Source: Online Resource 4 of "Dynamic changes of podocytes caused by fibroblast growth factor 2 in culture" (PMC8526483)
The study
The authors grow podocytes (visceral epithelial cells of the kidney glomerulus) out of glomeruli isolated from male Sprague Dawley rats, subculture them on laminin-521 in medium that ends up serum-free with all-trans-retinoic acid, and test what FGF2 does to their shape, slit diaphragm, cell cycle and migration. In this culture, cells have cell bodies and branching primary processes that interdigitate with those of neighbours.

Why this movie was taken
The text uses it as the control without FGF2, for comparison with movies of FGF2-treated cells; the caption itself does not name the treatment. It is a single-panel phase-contrast time-lapse of a confluent culture with no fluorescent marker, covering 48 h from day 6 to day 8 of subculture. Images were taken every 10 min and play at 15 frames/s. The caption gives a 50 µm scale bar, but none is evident in the two frames seen. The red circle is the authors' mark for a region at the periphery of a primary process.

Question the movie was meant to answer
Do the cell bodies and primary processes of these podocytes change over two days without FGF2, and if so, where and how?

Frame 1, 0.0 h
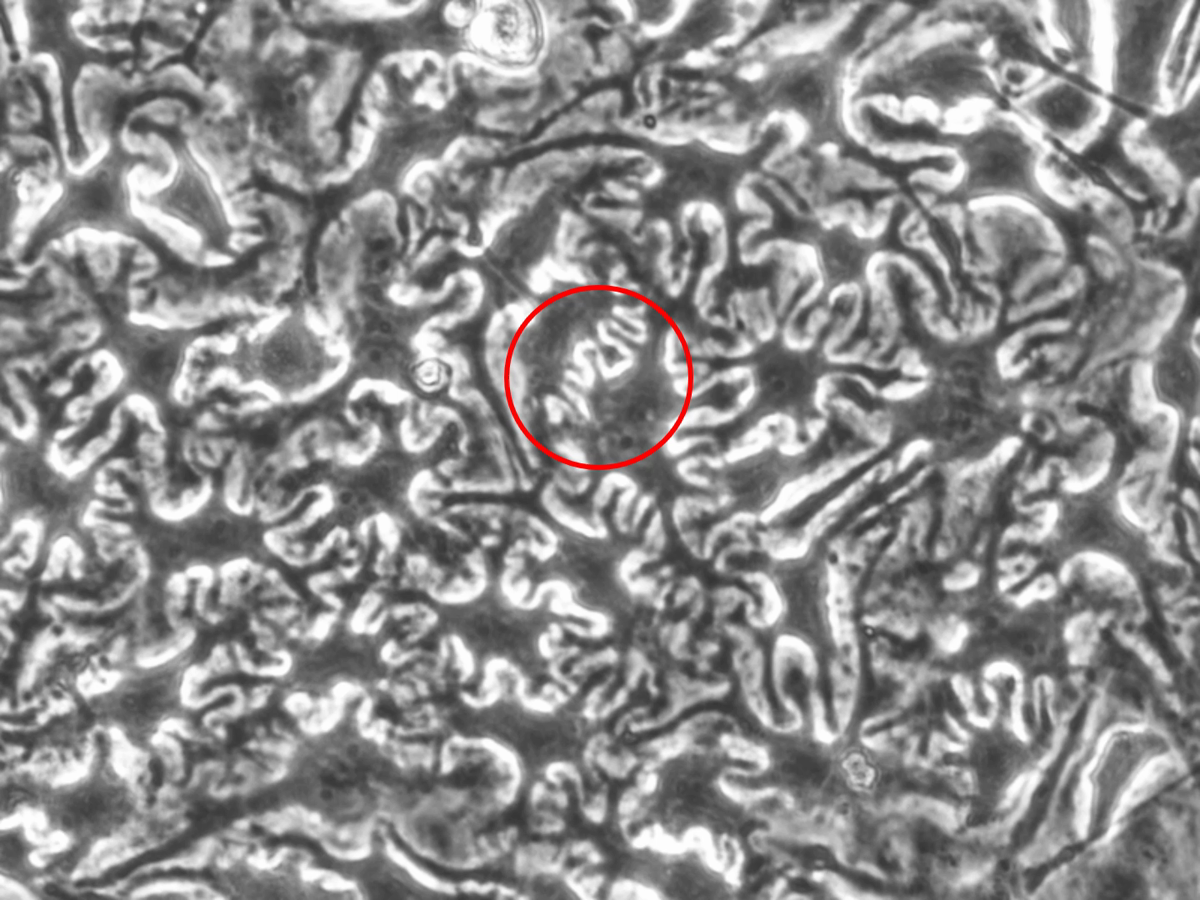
These podocytes have rebuilt in a dish part of the architecture they use in the glomerulus. There, each cell body sends out primary processes that branch into foot processes; these interlock with those of neighbouring cells, and slit diaphragms bridge the gaps to form part of the filtration barrier. Actin and microtubules support this shape, and adhesion to laminin anchors it. At day 6 of subculture the cells are confluent and well differentiated in outline: thick, phase-dark cell bodies extend blunt, branching processes, and bright, winding borders mark where they mesh with their neighbours. The halo of phase contrast exaggerates the width of these borders, so they cannot be read as gaps, and slit diaphragms are not resolved.

Differentiation is uneven. Many cells interlock through short, tightly folded lobes, whereas others run long, straight processes or border broad, flatter areas with less folding. Inside the authors' circle, a tight zigzag contact separates two dark cell regions, probably small projections from opposing processes.

Without FGF2, the movie asks whether this arrangement is static or continually remodelled. Cell bodies could hold their places while process edges extend, retract and refold. One frame shows the pattern but cannot tell us how stable it is.

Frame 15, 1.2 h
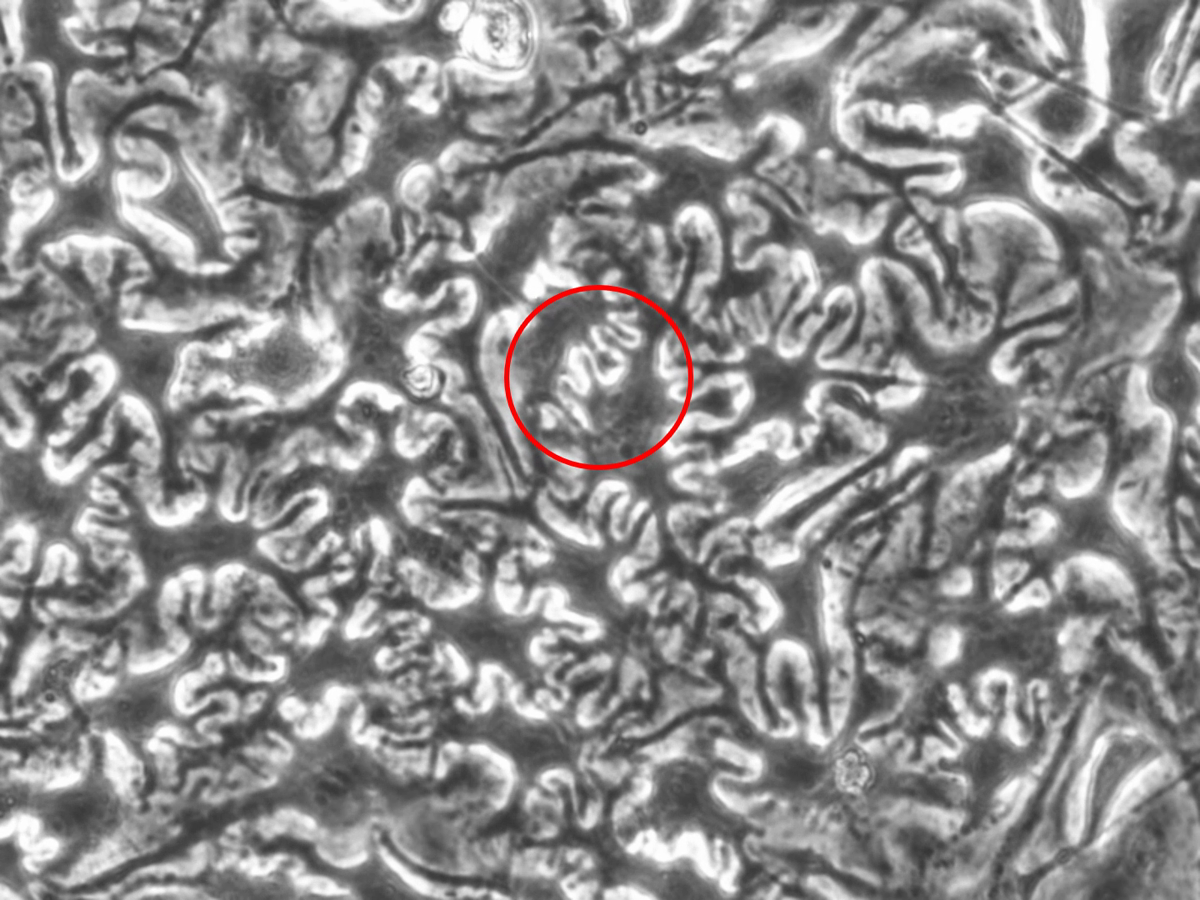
The podocytes keep their overall arrangement while their margins make small adjustments. Over this first hour or so, the cell bodies hold their places relative to one another, and the long processes, the broad flat areas and most interlocking lobes can still be matched one to one. No cell migrates, divides or detaches from its neighbours.

The changes lie at the process edges. In the circle, the zigzag contact persists between the same two cell regions, but its individual folds change in shape and spacing, so opposing projections are probably extending and withdrawing slightly against each other. Nearby, a folded border rounds into a bulging lobe.

This fits local actin turnover at the edge, with laminin adhesions and a steadier cytoskeletal core holding the bodies and process shafts, though none of these is labelled here. Slight focus shifts can also alter the bright borders, so the finest changes remain uncertain. So far the evidence favours a stable framework with mobile edges, but an hour is too short to rule out slow movement of the bodies.

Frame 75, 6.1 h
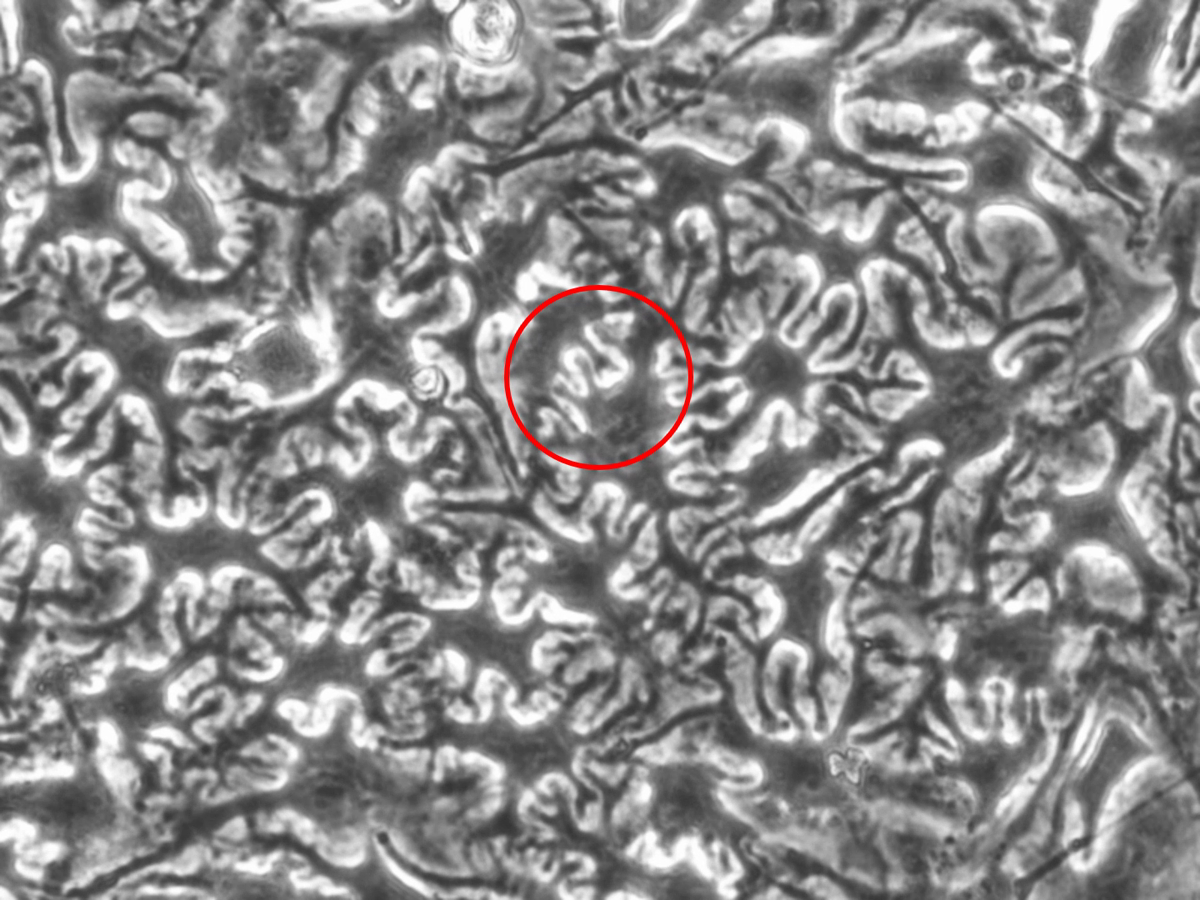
The podocytes keep rebuilding their margins on a framework that barely moves. Over these five hours most cell bodies and main process shafts hold their positions relative to their neighbours, and I see no division or clear migration. This strengthens the case for a stable core with mobile edges.

In the circle, the two cell regions stay in contact, but only part of their zigzag is rebuilt. At its upper end, two or three narrow folds blur from about 5 h and merge into one pale cap by 6 h, while the deep loop and the folds below it persist. Small projections have probably withdrawn or flattened there, so fine interdigitation can be lost locally without the cells parting. Elsewhere, a slender process lying diagonally between lobes becomes a darker, more continuous strand by about 3.6 h and stays that way, perhaps because it thickens or becomes less covered by neighbouring margins. A nearby broad, flat margin changes from rounded to angular.

Local actin assembly and contraction, with adhesions being remade, could produce such slow reshaping, but phase contrast cannot show whether the slit diaphragms are remodelled too.

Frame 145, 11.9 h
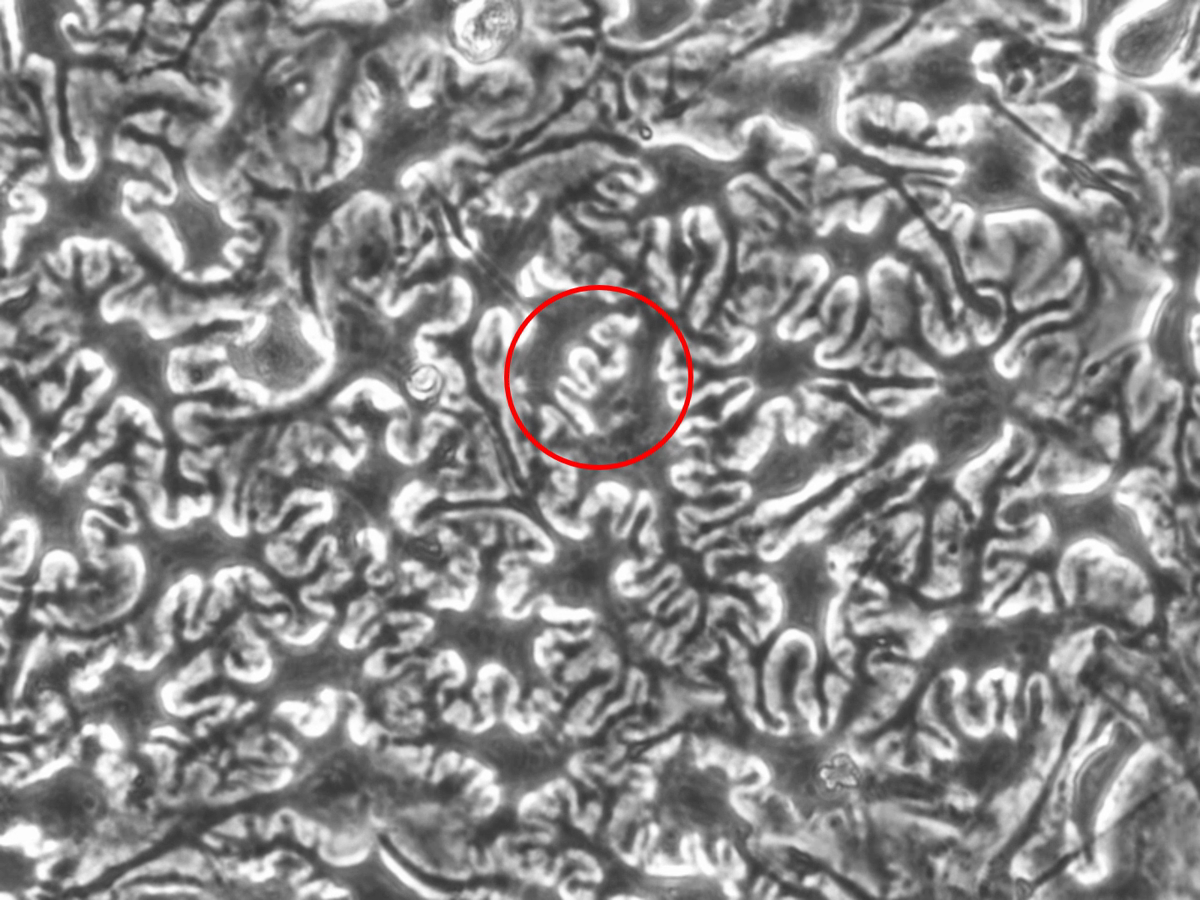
The podocytes now show that primary processes can put out new arms as well as lose folds. A cell body beside broad, pale lobes gains a dark, continuous arm across them, evident from about 9–10 h, while the rounded lobe it crosses becomes more wedge-shaped. Nearby, a branched process broadens and darkens. Both may reflect real extension or thickening, or existing processes becoming less covered by neighbours' thin margins.

In the circle, the simplified upper end of the contact stays simplified. The narrow folds lost by 6 h do not return by 11.9 h, and the largest loop becomes shallower as pale cytoplasm fills much of it, so the projection inside that loop has probably shortened or flattened. The lower folds persist between the same two cell regions, so one part of a contact can be rebuilt while the rest holds.

Most cell bodies still hold their relative positions, and a nearby comb of parallel lobes persists. In podocytes, microtubules and intermediate filaments occupy the cell body and primary processes, whereas foot processes rely on actin alone (PMC4598083). A similar division could preserve this framework while actin reshapes its edges, but neither is visible here.

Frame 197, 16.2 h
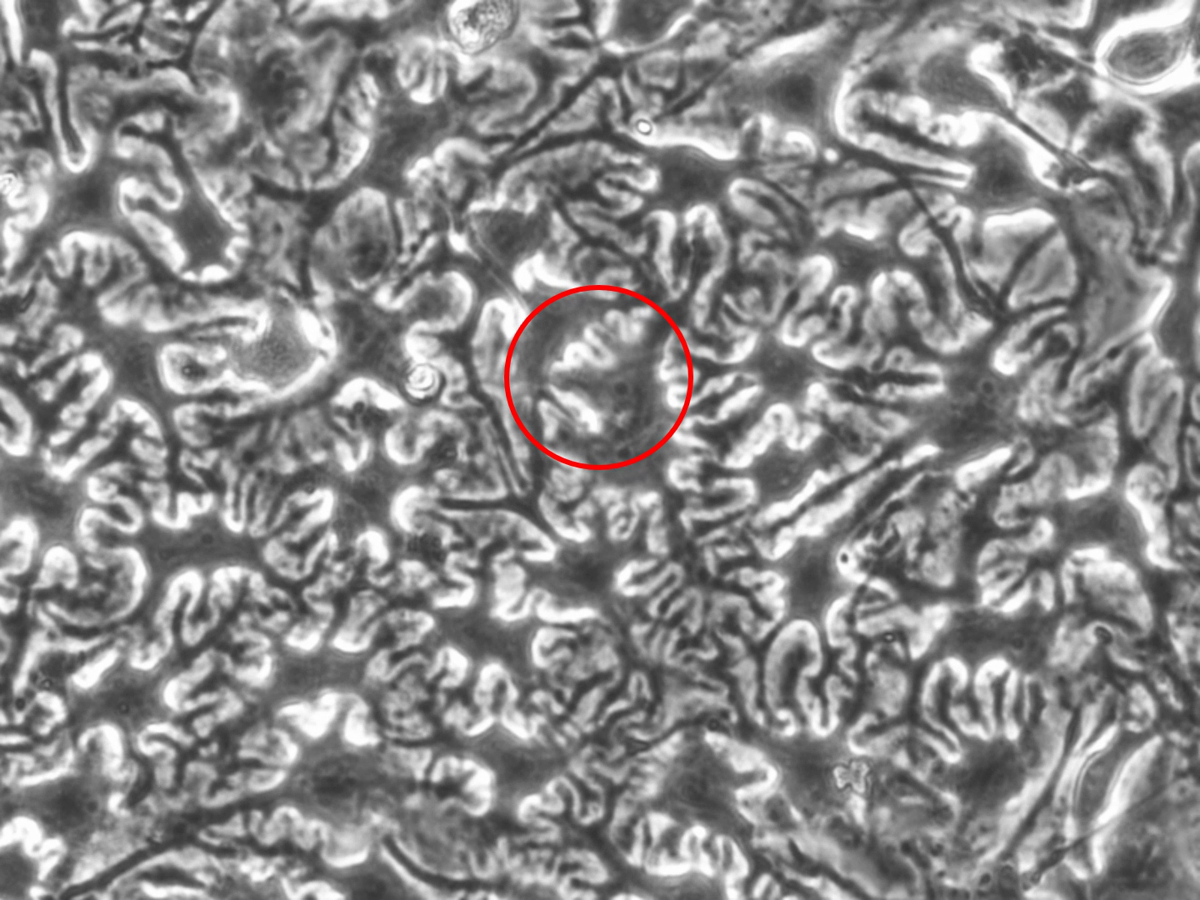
The podocytes are now remodelling the ends and side arms of primary processes, as well as their folded edges. Beside the broad, pale lobes, a cell body loses a dark arm, probably the one gained at 9–10 h: it fades from about 13 h and by 16 h mottled, thinner-looking cytoplasm occupies its place. The arm may have retracted or flattened, or a neighbour's margin may have covered it. Nearby, a long process ending in a hooked tip loses its hook by about 15 h and becomes slimmer and straighter, while its shaft keeps its course.

In the circle, the contact opens from about 14 h into an upper set of lobes and a lower wedge, with a dark band between them that widens by 16 h. A thin pale edge still curves round the tip of this band, so a projection from the cell on one side has probably pushed across to its neighbour and the border has bowed round it, rather than the cells losing contact.

Most cell bodies stay in place, without visible division. The stable framework therefore includes bodies and many shafts, but individual arms can come and go within hours.

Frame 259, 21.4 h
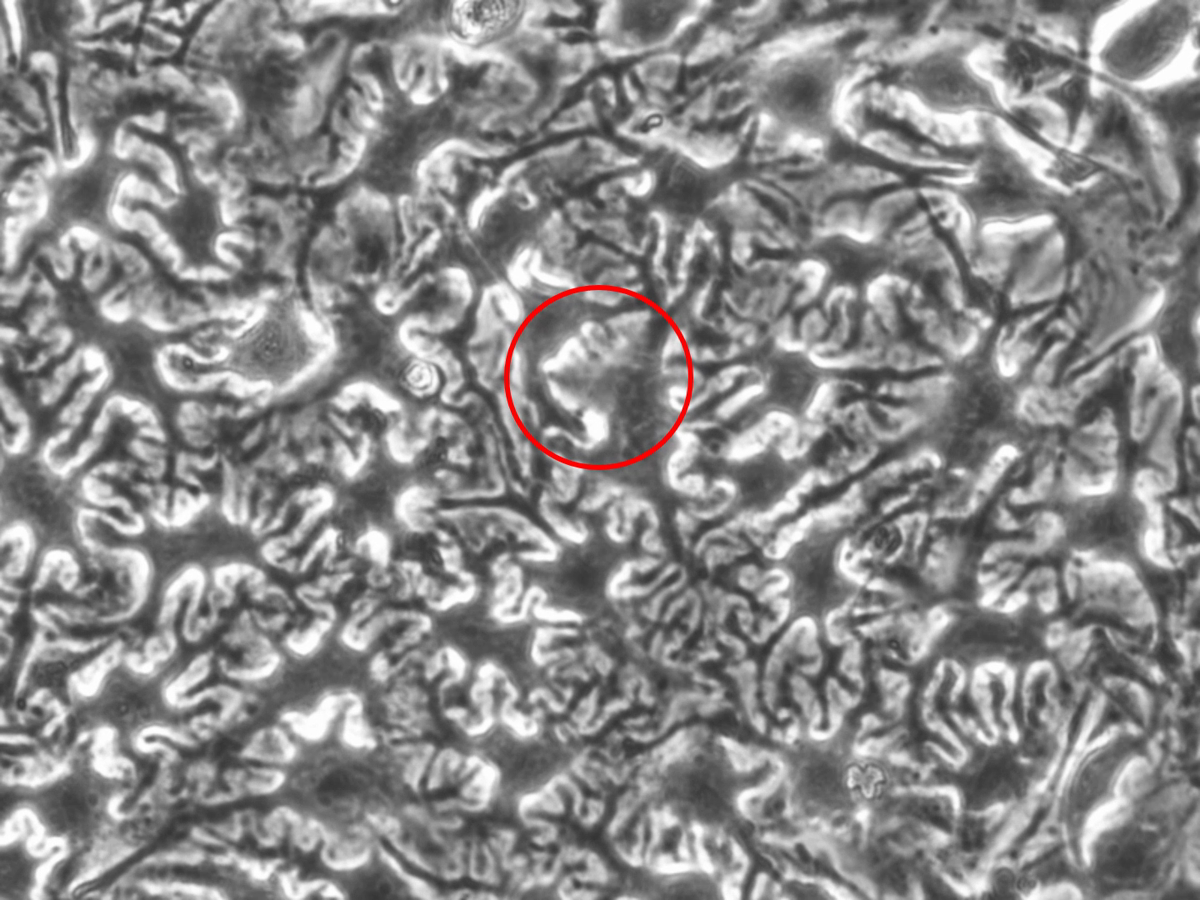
The podocytes keep exchanging territory at their margins while most cell bodies stay in place, again without visible division. In the circle, the upper lobes and lower wedge stay separated by the dark projection until about 20 h. The projection then pales, and by 21.4 h the two borders draw together at their far end into an open crescent around paler cytoplasm. The projection probably withdrew or flattened into a thin sheet; a neighbour's margin sliding over it would look similar. The lower wedge also rounds into a thick bowl, so the border is rebuilt and does not simply return to its former shape.

To the right of the circle, a blunt process reaching between two cell bodies narrows over several hours into a slender, straighter strand, and its once distinct tip can no longer be told apart from the opposite body. The lobes beside it lose some of their deep separation and come to share a smoother lower border. The cell above them gains a dark side arm by about 19 h. Such opposite changes in adjacent cells suggest local control of actin and adhesion rather than culture-wide retraction. A comb of parallel lobes elsewhere still persists, so remodelling remains uneven.

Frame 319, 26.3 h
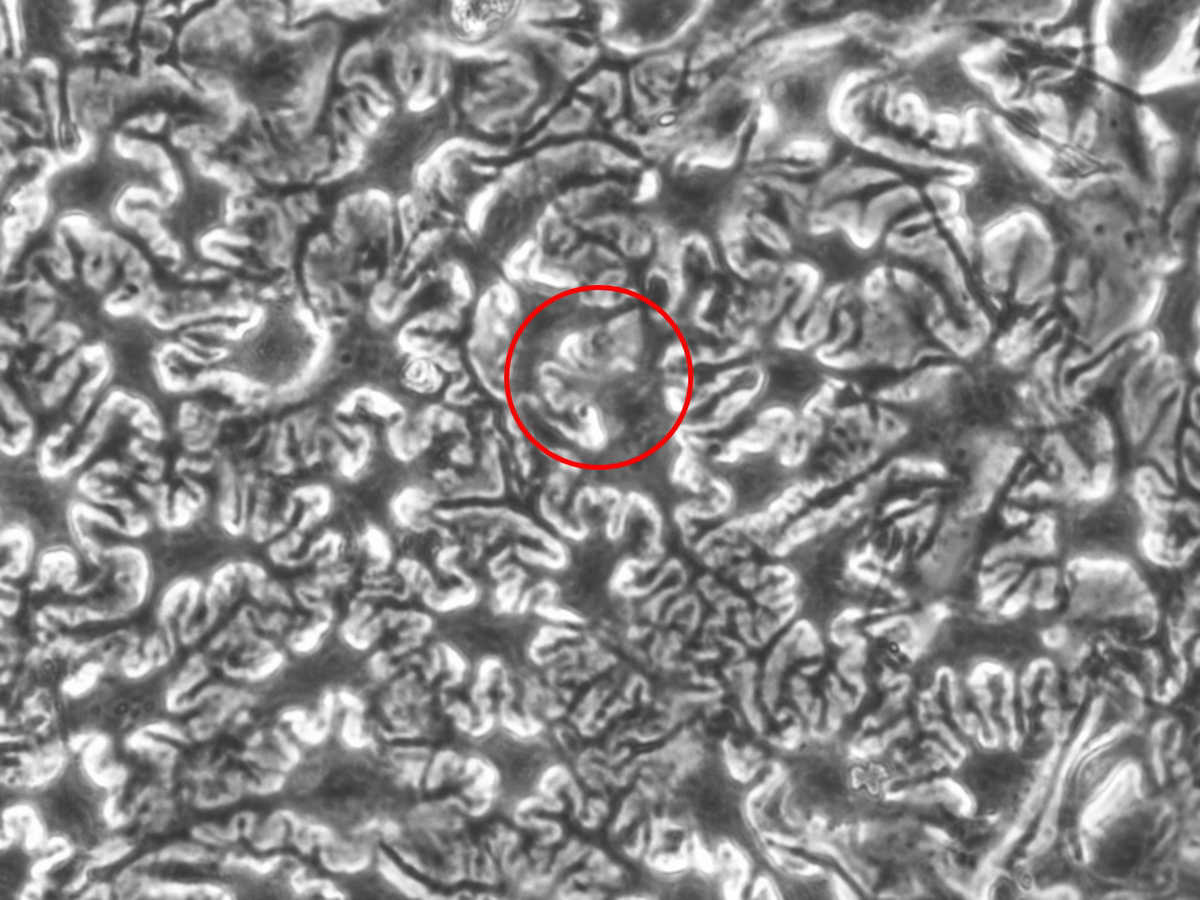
The podocytes keep redrawing their borders around cell bodies that mostly stay put. In the circle, the crescent closes into one continuous border and from about 23–24 h develops deeper notches. By 26 h it is a scalloped row of lobes, and a grey band enters beneath the upper ones without breaking the border on its far side. New small projections are probably pushing into the neighbour's margin, so interdigitation is rebuilt here while the contact stays joined.

Elsewhere, some margins lose relief. In the row of lobes to the upper right of the circle, several dark fingers disappear and leave a smoother, paler lobe. Farther right, below a cell body, a dark process gives way from about 24 h to a broad, grey sheet. Cytoplasm there has probably flattened and spread, or a neighbour's thin margin has slid across, since phase contrast cannot separate overlapping layers.

The lower comb of parallel lobes persists, so this smoothing is local, and I see no division.

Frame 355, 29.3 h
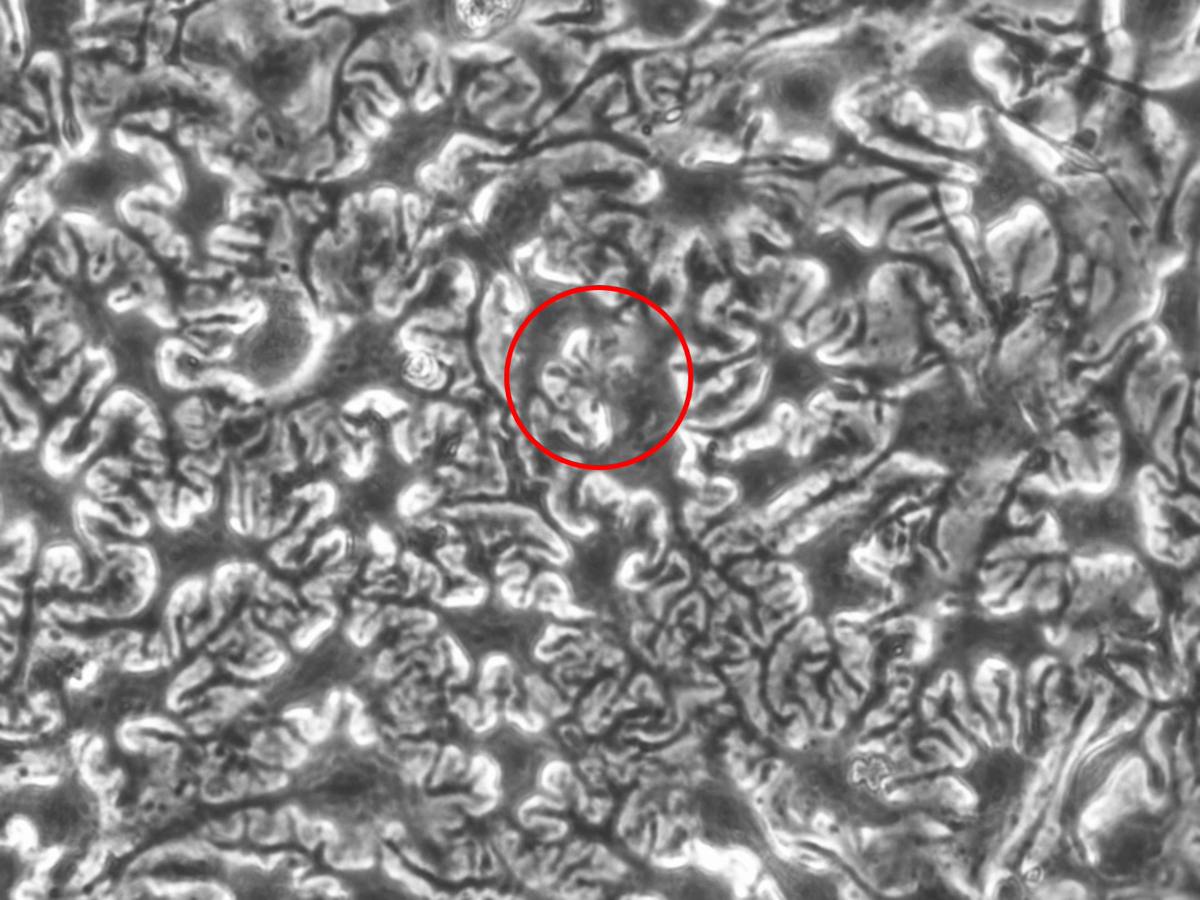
The podocytes continue to fold some margins while smoothing others, so the loss of relief seen earlier is not a culture-wide trend. At the far right, a broad, flat area is already crossed by dark strands beside a pale island; from about 27 h they sharpen around a second pale island, and both persist to 29 h. A neighbour's process has probably pushed farther into this area, or the thin sheet has drawn together into ridges. Just below the meeting point of several processes, a cell body's granular cytoplasm looks darker and broader by about 28 h, while fine strands on its right give way to a rounder lobe. Cytoplasm may be shifting from slender arms into the body, though changing overlap could look similar.

In the circle, the border stays joined and folds more tightly: the notches between its lobes narrow into short dark folds, and the whole contact gathers into a compact cluster next to mottled, flatter cytoplasm. Small opposing projections are probably being added within a contact that holds. The long straight process above the darkened body and most cell bodies stay in place, without visible division.

